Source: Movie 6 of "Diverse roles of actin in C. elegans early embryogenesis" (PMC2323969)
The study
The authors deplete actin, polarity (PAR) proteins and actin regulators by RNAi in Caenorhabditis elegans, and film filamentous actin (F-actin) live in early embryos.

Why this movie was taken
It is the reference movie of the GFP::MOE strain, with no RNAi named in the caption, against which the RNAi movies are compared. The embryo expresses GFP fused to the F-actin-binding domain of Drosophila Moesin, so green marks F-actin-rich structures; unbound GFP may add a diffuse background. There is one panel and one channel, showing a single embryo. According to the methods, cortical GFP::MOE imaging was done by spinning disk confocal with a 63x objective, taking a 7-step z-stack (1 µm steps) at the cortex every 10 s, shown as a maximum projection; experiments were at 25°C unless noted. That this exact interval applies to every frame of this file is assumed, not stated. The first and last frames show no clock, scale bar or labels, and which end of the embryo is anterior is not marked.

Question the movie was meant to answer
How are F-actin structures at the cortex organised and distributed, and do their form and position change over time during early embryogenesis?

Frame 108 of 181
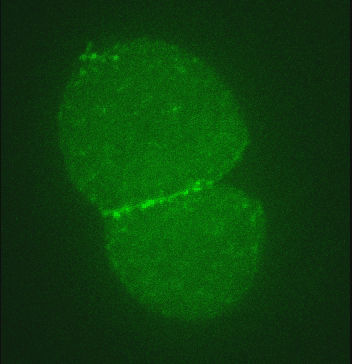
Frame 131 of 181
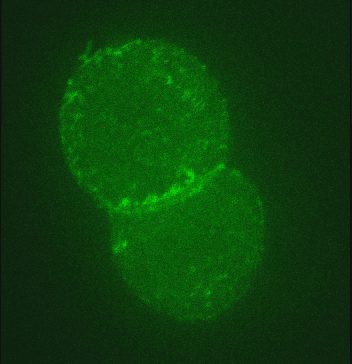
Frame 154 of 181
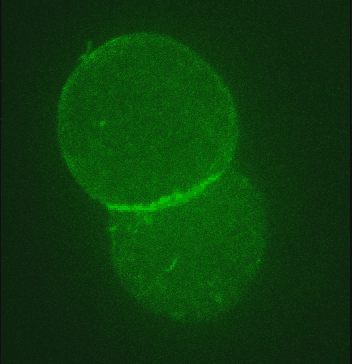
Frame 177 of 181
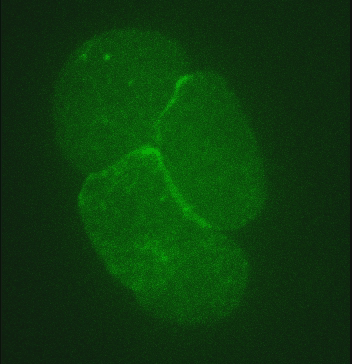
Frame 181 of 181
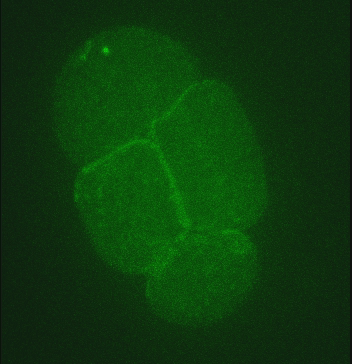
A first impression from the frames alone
AB indents much earlier and deeper on the side touching P1 than on its free side. The frames show the contact still bowed toward P1 at 155 and forming a sharp peak into AB by about 157. At 160 this peak is several times deeper than the shallow notch on AB's free flank, and the F-actin line across AB completes only at about 166-168. The peak lines up with the later ABa-ABp boundary. AB's furrow may start on the contact side and pull adherent P1 cortex inward, or P1 may push in as AB loses pressure. Earlier work describes the contact flattening before AB divides. A sharp peak aligned with the furrow goes further and suggests mechanical coupling between a dividing cell and its neighbour. P1's own notch instead shows on its free flank.

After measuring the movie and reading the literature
Dividing AB cell indents first against its neighbour
In the one control worm embryo filmed, the boundary between the dividing larger cell and its neighbour turned inward one to four frames before the larger cell's opposite side; a mutant-like embryo did not repeat the delay, and the cause is untested.

In the two-cell worm embryo the anterior cell AB bulges into its neighbour P1, then divides. The first reader saw the shared boundary spring into AB well before AB's other side indented. The decisive tests (full-depth imaging, loss of adhesion, P1 ablation, blocked furrow) cannot be run on these files, and the one comparable movie that could have repeated the delay did not.

What is seen, in 1 of 1 control embryo: the contact bows toward P1 by 7-12 px until frame 155, is 15 px inside AB at 156, 35 px at 159-160 and about 42 px by 165. The opposite surface follows later, by 4 frames at x=165 but only 1-2 frames at x=140-155. F-actin across AB rises first near P1 and reaches the opposite side near 166. Debris stayed fixed and no frames are duplicated.

Three parts of the description fail or shrink. The contact lifts as a broad plateau and sharpens gradually, from 137 degrees at 156 to 98 at 164, so there is no sharp peak at 157. 'Several times deeper' holds for notch depth (42 vs 5 px), but displacement at 160 differs about 2-fold, and by the end is equal at x=165 and 1.6-fold at x=155. 'Much earlier' depends on the column.

Other embryos, one each: in par-1(RNAi) the contact bends into AB by up to 41 px along the furrow and the opposite edge recedes about 10-13 px, but both start at 158. In par-6(RNAi), where AB's furrow misses the contact, it bows away from AB. In par-2(RNAi), with furrows on both sides, the trace is unsteady. So the peak recurs in 1 of 3 and the lag in 0 of 3. P1 divides close in time in all three, so they are imperfect controls.

I infer two steps: collapse of AB's pressure bulge, then bending of the boundary by AB's contractile band. Their order is not resolved, because the F-actin band appears in the same frame as the lift. Pushing by P1 is a serious rival.

Figures 3 and 4 and the text passages of the source paper do not describe the event. The nearest opened work shows that AB's asymmetric ring closure requires P1 contact (PMC10709429) and that the bulge flattens before AB divides (PMC3254656). What remains new is a frame-by-frame view of the cusp in one embryo: an illustration of known coupling, and a weak lead on which side moves first.

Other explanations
(a) P1, or its rounding daughter in par-1, pushes in while AB loses pressure and AB's daughters flank it in the shell, without furrow pull. For: the movement starts broad; P1 F-actin at the contact corner rises 104 to 118 at 155-157. Against: late sharpening in line with the furrow; par-6 contact bends the other way. 0.25 as main cause; likely contributes to step (i). (b) A ring that truly starts on the P1 side. For: F-actin along the furrow rises first near the contact. Against: the lag shrinks to about 1 frame at x=140-155; in par-1 both sides start at frame 158 (0 of 1 repeat); only part of the ring's depth is seen, and left-right asymmetric AB ring closure is known (Schonegg 2014 as cited in PMC7394549). 0.12. (c) Projection, tilt or missed interval explains the whole event. For: one-frame jump, thick projected contact. Against: fixed debris, smooth following frames, bend also in par-1. 0.08.

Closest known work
Nearest opened: PMC10709429 (passages read), Hsu et al. 2023. AB in intact embryos closes its ring asymmetrically; unilateral closure requires P1 contact; isolated AB closes symmetrically. Same: the P1 contact makes AB division asymmetric. Differs: myosin ring eccentricity in 4D; no cusp of the contact in passages read. They do not state which side leads; obstruction of flow by adhesion would make the attached side lag (my inference), opposite to the order here. PMC3254656 (read), Fujita and Onami 2012: AB-to-P1 bulge, then flattening before AB cytokinesis, n = 20. Same: bulge reversal. Differs: inward peak not measured in what I read. PMC7394549 (passages): AB skew; cites left-right asymmetric AB ring ingression. PMC12236823 (passages): tension maps; notes P1 shape change near the AB contact late in the two-cell stage. PMC12013513 not opened (abstract): unilateral furrowing in the zygote. LEFT AS NEW: only the frame-by-frame contact cusp and its 1-4 frame lead, in one control embryo.

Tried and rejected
Hull notch depth as the sole measure: inflated on the contact side by ABp's corner sliding past P1, and the 7-8 px opposite-side values at 156-157 lie at x=110, away from the later furrow. Comparing contact and opposite side at different columns, as in my first draft: replaced by same-column values, which shortened the lag to 1-4 frames and made the final depth equal at x=165. Splice or drift: not supported. First par-1 outline (threshold 73) followed halo and a neighbouring embryo; discarded for row-wise edges. par-1 ridge outlier at 152 (-8 among +6 to +8). par-2 ridge tracing jumps at 187-197; no peak claim or refutation rests on it. The 'free' side lies near the eggshell, so it is called the opposite side.

